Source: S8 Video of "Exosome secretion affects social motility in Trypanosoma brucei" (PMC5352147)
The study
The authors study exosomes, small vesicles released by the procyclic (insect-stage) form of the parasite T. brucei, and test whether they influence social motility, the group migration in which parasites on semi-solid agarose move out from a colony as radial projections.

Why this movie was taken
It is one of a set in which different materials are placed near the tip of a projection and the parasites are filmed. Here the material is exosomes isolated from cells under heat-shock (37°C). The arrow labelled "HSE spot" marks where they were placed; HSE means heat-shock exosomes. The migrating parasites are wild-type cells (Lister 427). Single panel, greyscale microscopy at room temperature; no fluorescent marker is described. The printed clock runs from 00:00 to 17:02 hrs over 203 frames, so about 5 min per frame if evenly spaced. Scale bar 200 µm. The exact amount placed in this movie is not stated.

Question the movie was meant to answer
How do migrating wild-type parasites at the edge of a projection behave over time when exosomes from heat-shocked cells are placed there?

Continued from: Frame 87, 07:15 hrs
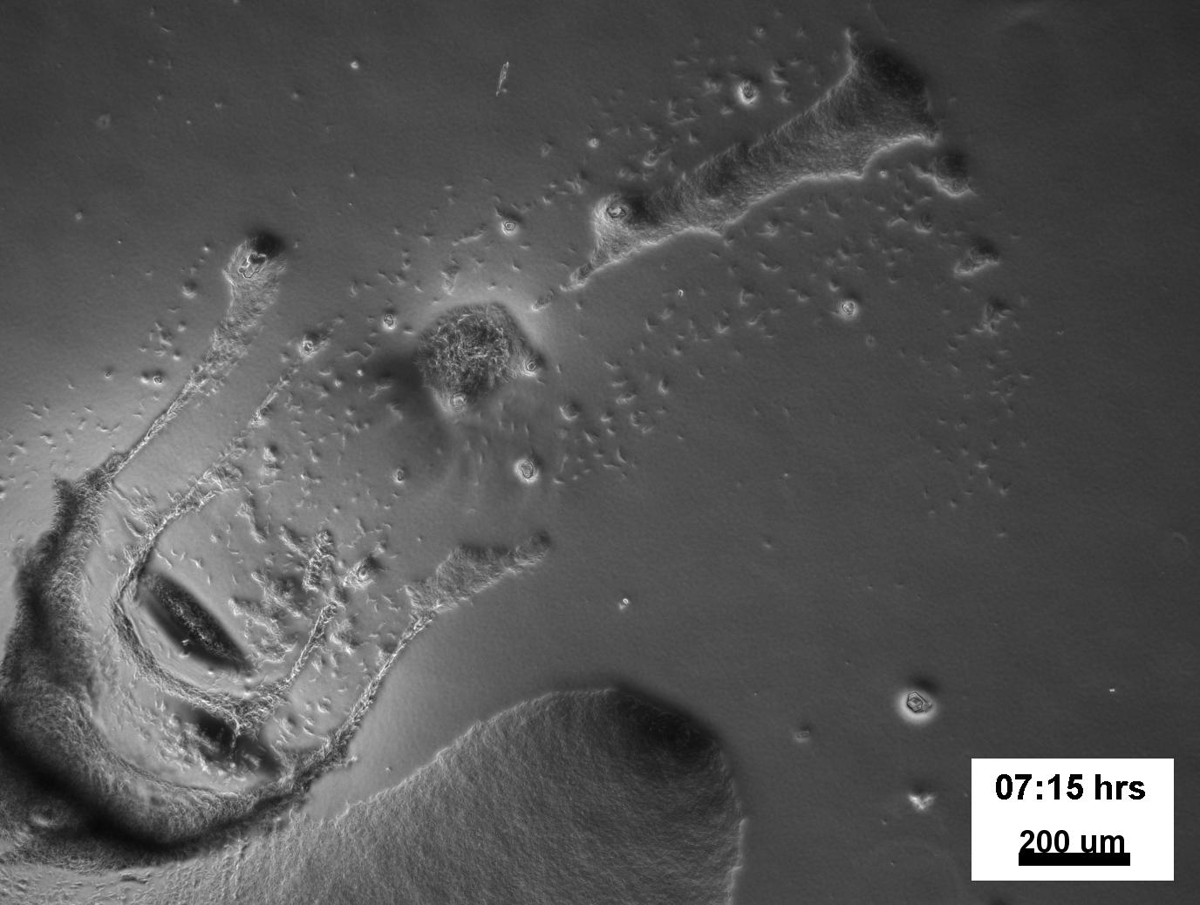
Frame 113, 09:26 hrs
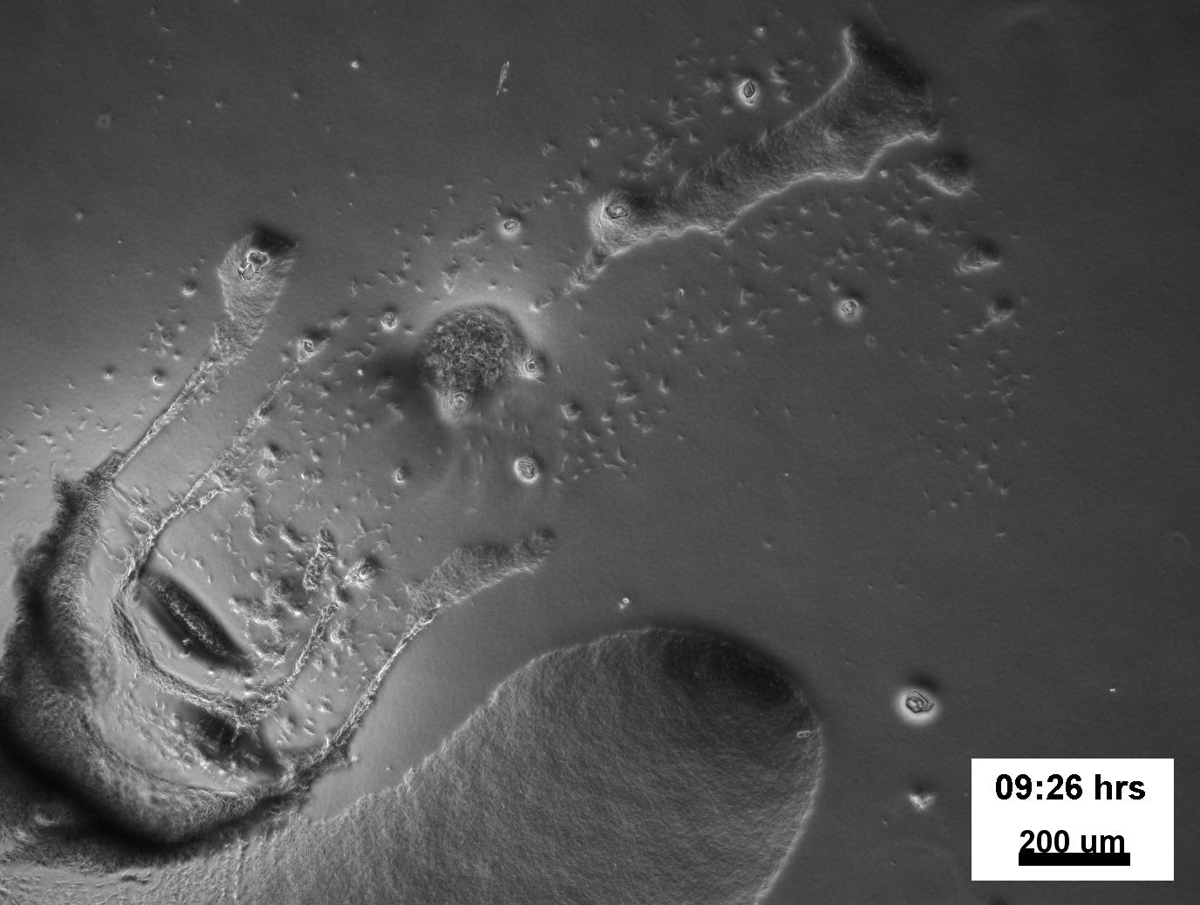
The large community's lobe keeps advancing past the HSE zone. Its outer flank gains about 140 µm and its leading edge about 105 µm, or near 75 µm/h along the lobe's own oblique axis. Next to the crescent, its edge is almost stationary, but farther forward the flank facing the band also moves toward it. The gap to the band's tip narrows from about 270 to 200 µm. The group is therefore not retreating from the spot, although it still does not enter the zone.

Between 08:41 and 09:06 the front reaches a particle, draws out into a point there, then smooths beyond it with the particle inside. This suggests a fluid edge wetting an obstacle, with cell motility and surface tension probably acting together.

Around the zone, parasites at the far arm's tip gather into a broader, rounder head centred on a faceted crystal that has been growing since early in the movie. Other crystals in the field grow too, which probably means the surface is slowly drying. Cells may collect where crystals hold extra fluid. The strip's near end, also beside a crystal, rounds up. The band's bend changes little, and single parasites remain in place in the pocket.

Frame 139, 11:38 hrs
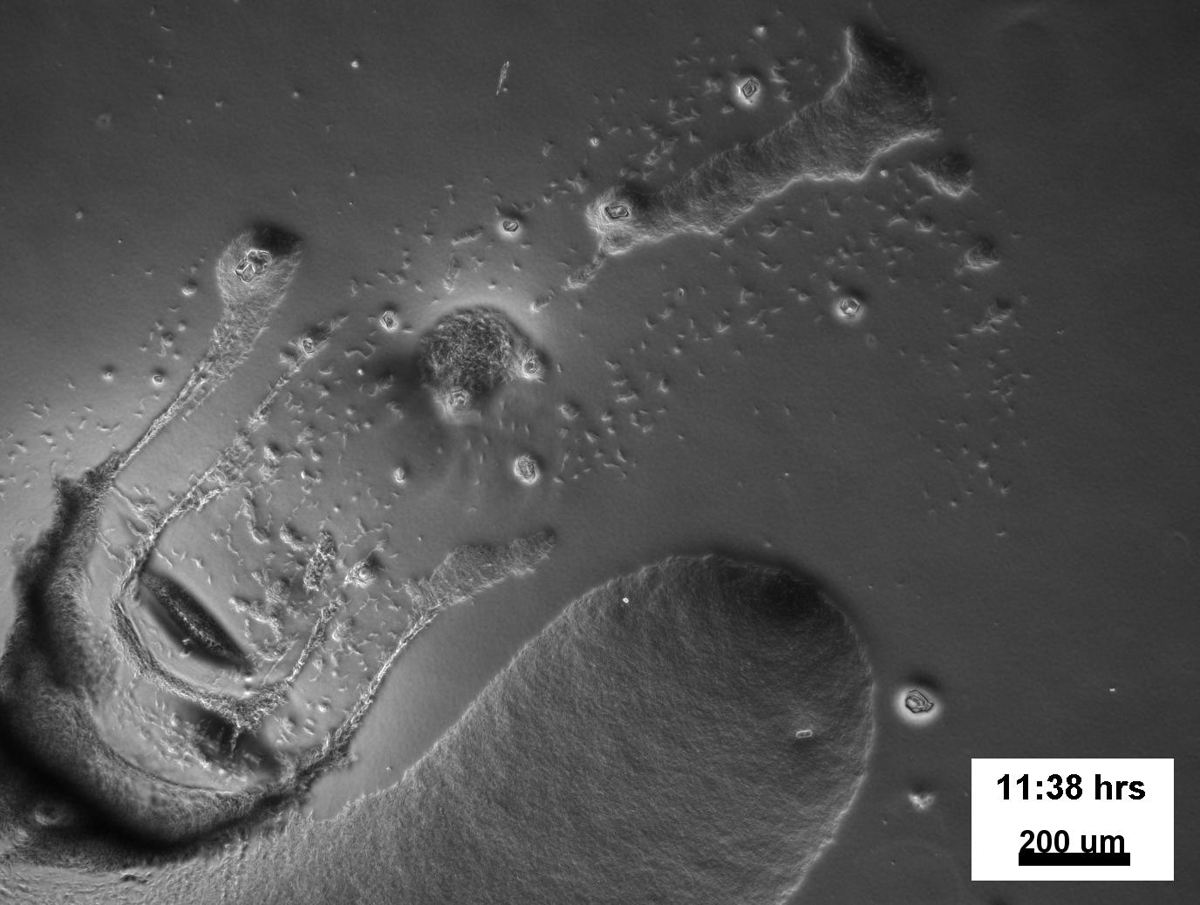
The large community's lobe keeps advancing past the HSE zone, but its growth has swung forward. The leading edge gains about 130 µm (near 60 µm/h) while the outer flank gains only about 90 µm, slower than before; along its oblique axis it still moves at about 80 µm/h. Its parasites also fill in toward the band, and the gap to the band's tip shrinks from about 200 to 95 µm, with the nearest edges about 75 µm apart. This further weakens the idea of lasting repulsion from the spot. Near the crescent the edge stays almost fixed and the wedge open, so a local barrier or short-range avoidance remains possible.

By 10:12 the front catches on a second particle, forming a corner there, then rounds out beyond it. The engulfed particle stays put, so it is probably stuck to the agarose while motile cells and their fluid wet past it.

Elsewhere, the far arm's head broadens slightly and the strip's edge smooths, but a small satellite group beyond the strip loosens into scattered cells, so cohesion does not hold every group together. Single parasites persist in the pocket.

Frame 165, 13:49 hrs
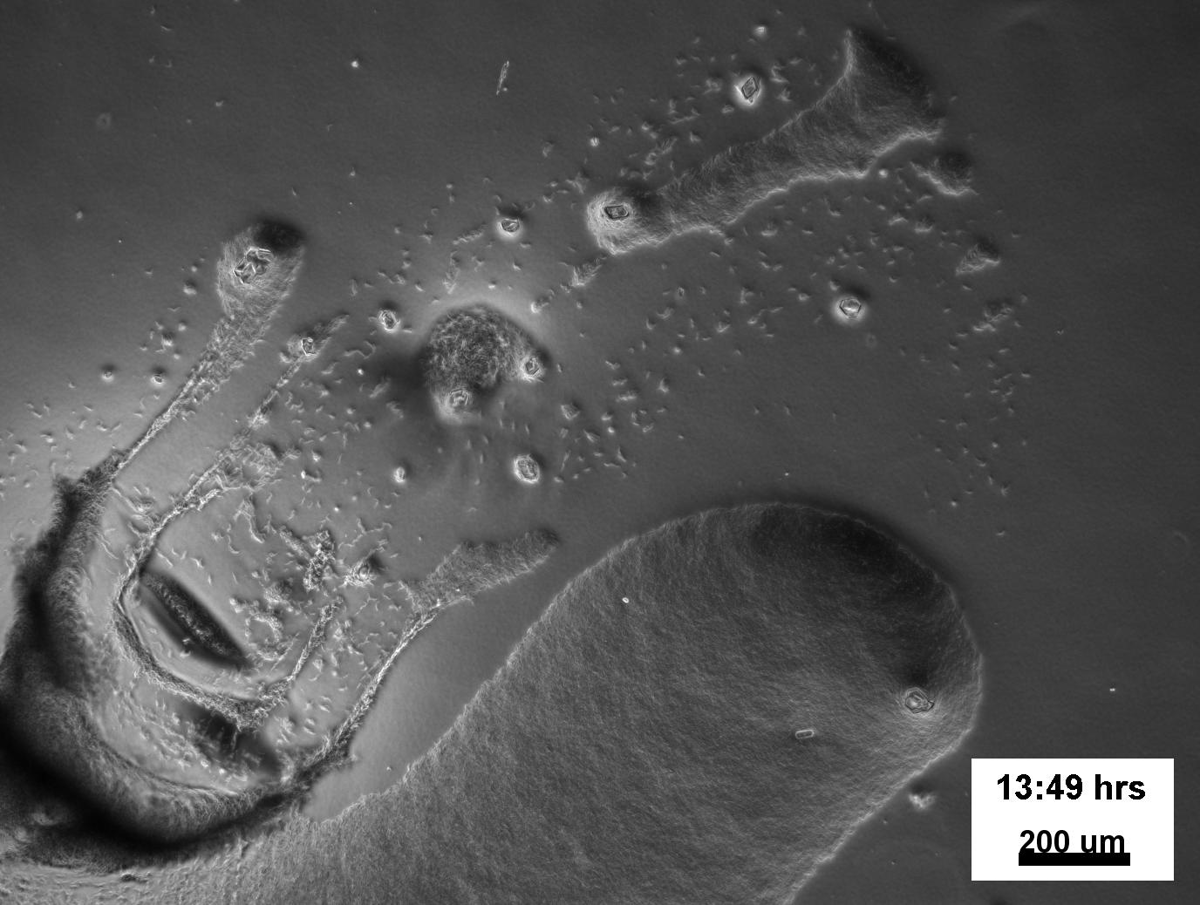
The large community's lobe makes a sudden sideways leap that is best explained by wetting, not steering. At 11:53 its outer flank is still separate from a large crystal; at 11:58 it has bridged to it through a narrow point, and by 12:03 cells encircle it. The flank advances about 120 µm in those ten minutes and 140 µm by 12:23. The hollow left between nose and front then fills, while the flank creeps only about 40 µm more. The crystal probably held its own fluid meniscus, and merging with it would let capillarity pull film and swimming cells along. This outward surge should therefore not be read as repulsion from the exosomes.

The leading edge slows to about 40 µm/h, perhaps because fluid and cells were diverted sideways, although along its oblique axis the lobe still averages over 70 µm/h. The nearest gap to the band's end narrows from about 75 to 45 µm, without contact, and the wedge near the crescent stays open.

Across the spot, the strip's near end rounds up around its own crystal and detaches from its thin tail, leaving a small remnant. Parasites packed in the inner band regroup into a denser clump, so grouped cells remain active beside the spot, whereas the lone cells in the pocket hardly change position.

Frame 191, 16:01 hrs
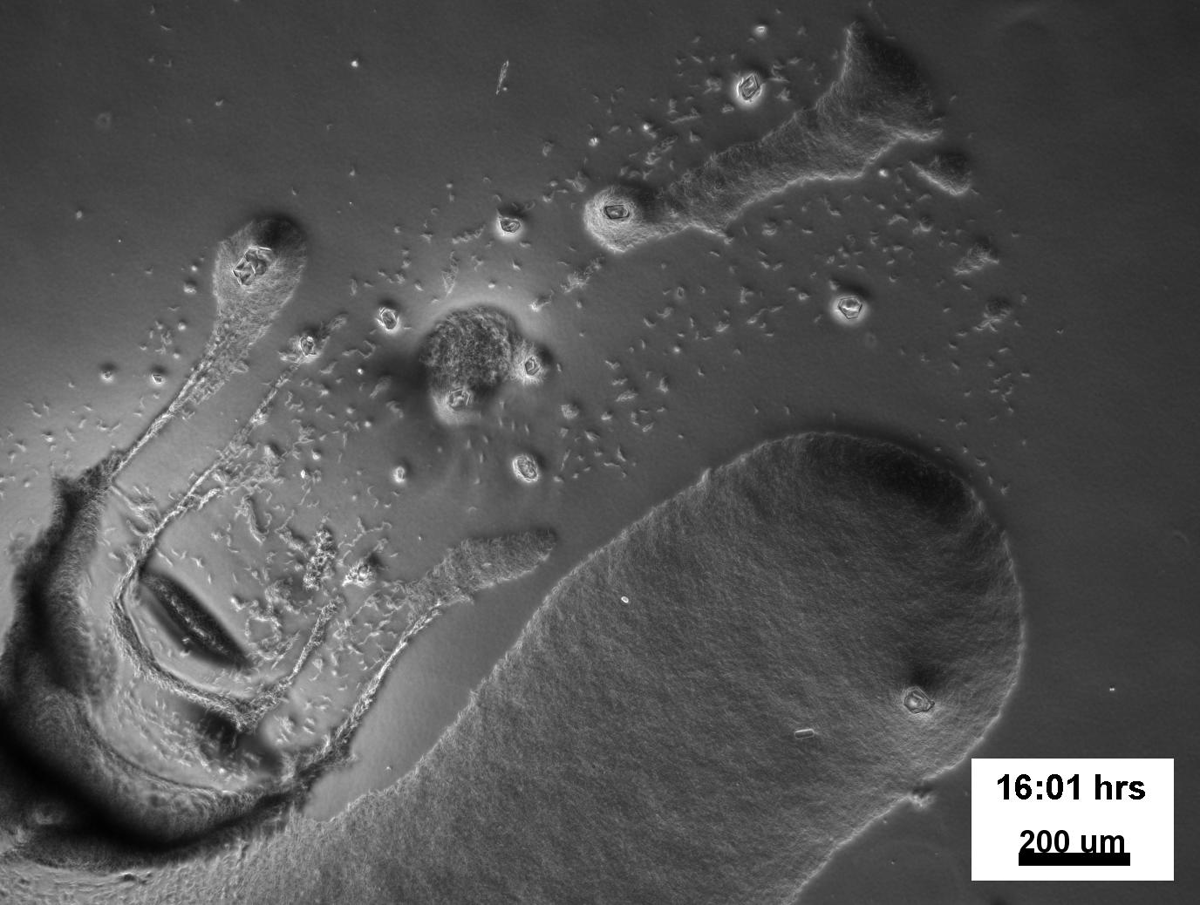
The large community's lobe returns to forward spreading: its leading edge gains about 125 µm (near 55 to 60 µm/h), while its outer flank gains only about 70 µm. This recovery fits the idea that merging with the large crystal only briefly diverted fluid and cells sideways. The advancing cells have now overtaken a few scattered single parasites. The outer flank has also touched another particle, without a comparable surge, so contact alone is not enough; a smaller meniscus may be why.

Beside the zone, the nearest gap to the band's end still shrinks, but only from about 45 to 30 µm, much slower than before. Part of this comes from the band's end thickening as its own cells spread. The slow closing could be short-range avoidance between groups or local resistance in the film. Since the lobe is growing mainly forward, it may simply be passing the tip.

The rounded cluster draws back from the particle beside it, consistent with cohesion, whereas a clump on the inner band loosens. Single parasites in the pocket remain almost where they were, so they are more likely stranded than indifferent to the vesicles.

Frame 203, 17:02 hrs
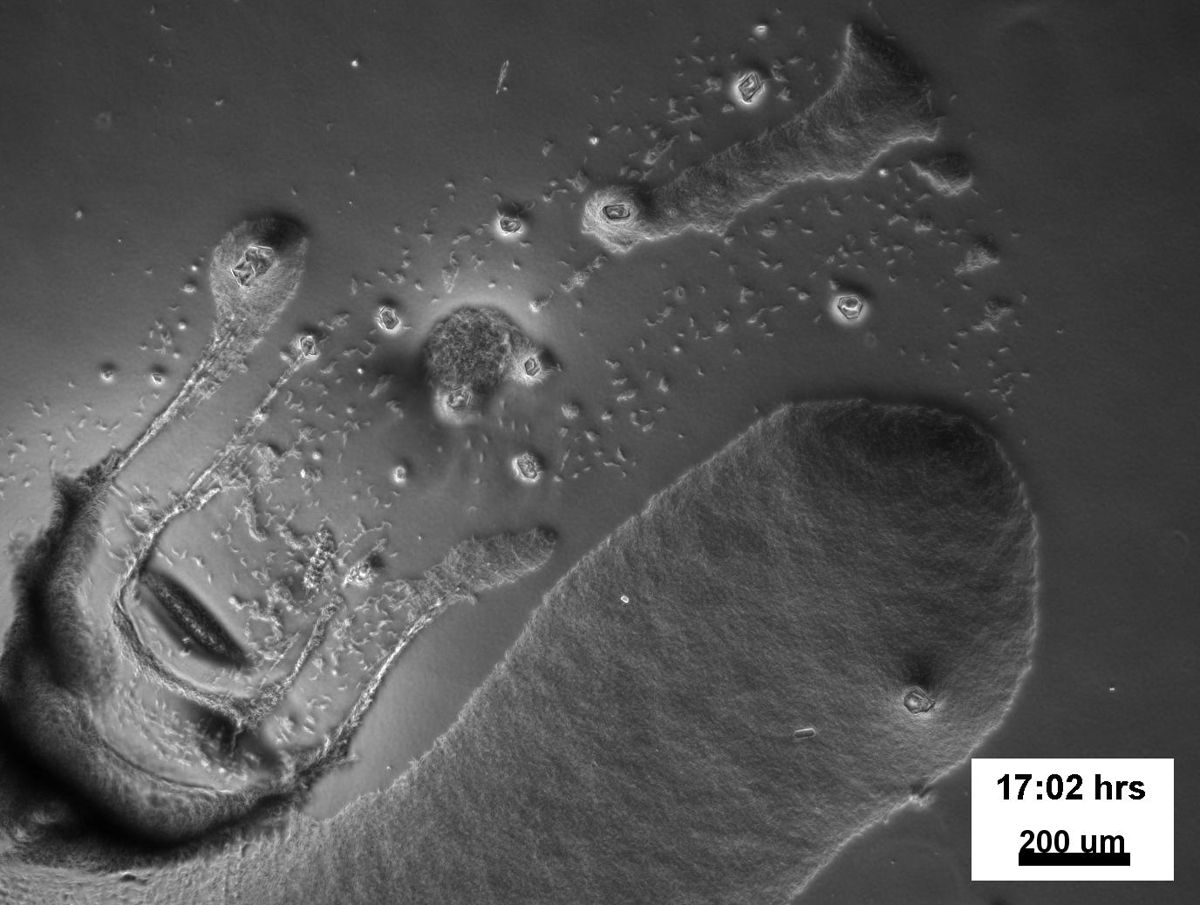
The large community's lobe keeps spreading forward past the HSE zone, gaining about 60 µm at its leading edge in this hour, while its outer flank gains only about 25 µm. The front advances unevenly: around 16:21 a notch and corner form at its outer shoulder, then fill in and round off. Parasites probably push against a locally pinned film edge until fluid and cells wet past it.

The flank facing the band hardly moves near the tip, leaving a gap of only about 25 to 30 µm, roughly a cell length or two. Because the front has now passed that point, this fits the lobe bypassing the tip, though very short-range avoidance is still possible. Strip, cluster and crescent hold their outlines, and single parasites remain in the pocket.

Over 17 hours, the community has gone around the HSE zone without entering it. That fits group-level avoidance. The lobe also narrowed its distance to the band, so it did not retreat. The single cells that stayed are not good evidence against avoidance, because they hardly moved anywhere in the field, while packed cells at the same distance kept rearranging. Separating exosome signalling from the displaced cells and dented agarose needs comparison with other applied materials.

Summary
Procyclic *T. brucei* driven by their flagella swim in a thin fluid film on agarose, and crowded groups advance together. At 00:00, packed crescent-like bands already partly ringed the HSE spot, probably because applied fluid had displaced the cells. By 02:36 the large community beside the spot had spread into two lobes, while its middle stayed behind the crescent and thin files of cells lengthened along the zone's rim. After the field was repositioned at 05:03, only one lobe could be followed. It advanced steadily past the zone at about 70–85 µm/h along its axis, far slower than single-cell swimming. Its flank surged about 120 µm between 11:53 and 12:03 on meeting a large crystal, probably by wetting. By 17:02 its front had moved roughly 0.9 mm diagonally from its 05:03 position without entering the zone.

Smaller groups behaved differently. The ragged sheet opposite condensed early into a strip and a cluster, which parted by about 04:40, probably through cohesion and surface tension. Single parasites stayed beside the spot throughout, but hardly moved, there or elsewhere.

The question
The movie answers this largely in favour of group-level avoidance, without proving its cause. The migrating community went around the HSE zone and never entered it: its middle was held behind the crescent while the lobes bulged outward (00:00 to 02:36), and the visible lobe then passed alongside (05:03, 11:38, 17:02). It was not a retreat: the lobe closed to within about 30 µm of the outer band's end. In the same study's S4 movie, the group first advances and then withdraws from exosomes. Lone cells in the pocket say little, because they were nearly immobile.

Vesicles are invisible here, and displaced cells or dented agarose could block entry. The companion movies make a dent alone a weaker explanation. With detergent-treated exosomes (S7) the spot has a similar dent, yet the community spreads over much of the zone within about three hours. With exosomes damaged at 65°C (S6) it floods the marked spot within two to three hours. These are single movies with different starting geometries, and none has the same broad crescent of displaced cells, so replicates and a buffer control with matched placement are still needed.

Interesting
1. Packed parasites changed places within every five-minute frame, whereas isolated cells hardly moved for hours. Swimming may need a fluid film that only groups maintain, or the isolated cells may be dead or stuck. I am confident in the contrast but not the cause. Test by adding a little medium over lone cells, and with a viability dye.

2. The front jumped around one crystal but not every particle, and cells gathered around growing crystals at the far arm's head and the strip's end. The crystals probably reflect slow drying. Capillarity may shape projections and mimic steering. I am fairly confident wetting contributes. Test with inert beads of different sizes, surfactant, controlled humidity, and fluorescent tracers in the film.

3. The lobe's approach to the band's end slowed sharply below about 45 µm, leaving a narrow open gap. This could be short-range avoidance, or the lobe simply bypassing the tip. In other work, procyclic cells acidify their surroundings and early procyclics are repelled by acid (PMC8807625), and projections avoid one another (PMC2813273), so the cells themselves could repel without exosomes. My confidence is low. Test by aiming projections at live, killed or exosome-deficient bands on a pH-indicator plate, with single-cell tracking at high frame rate.

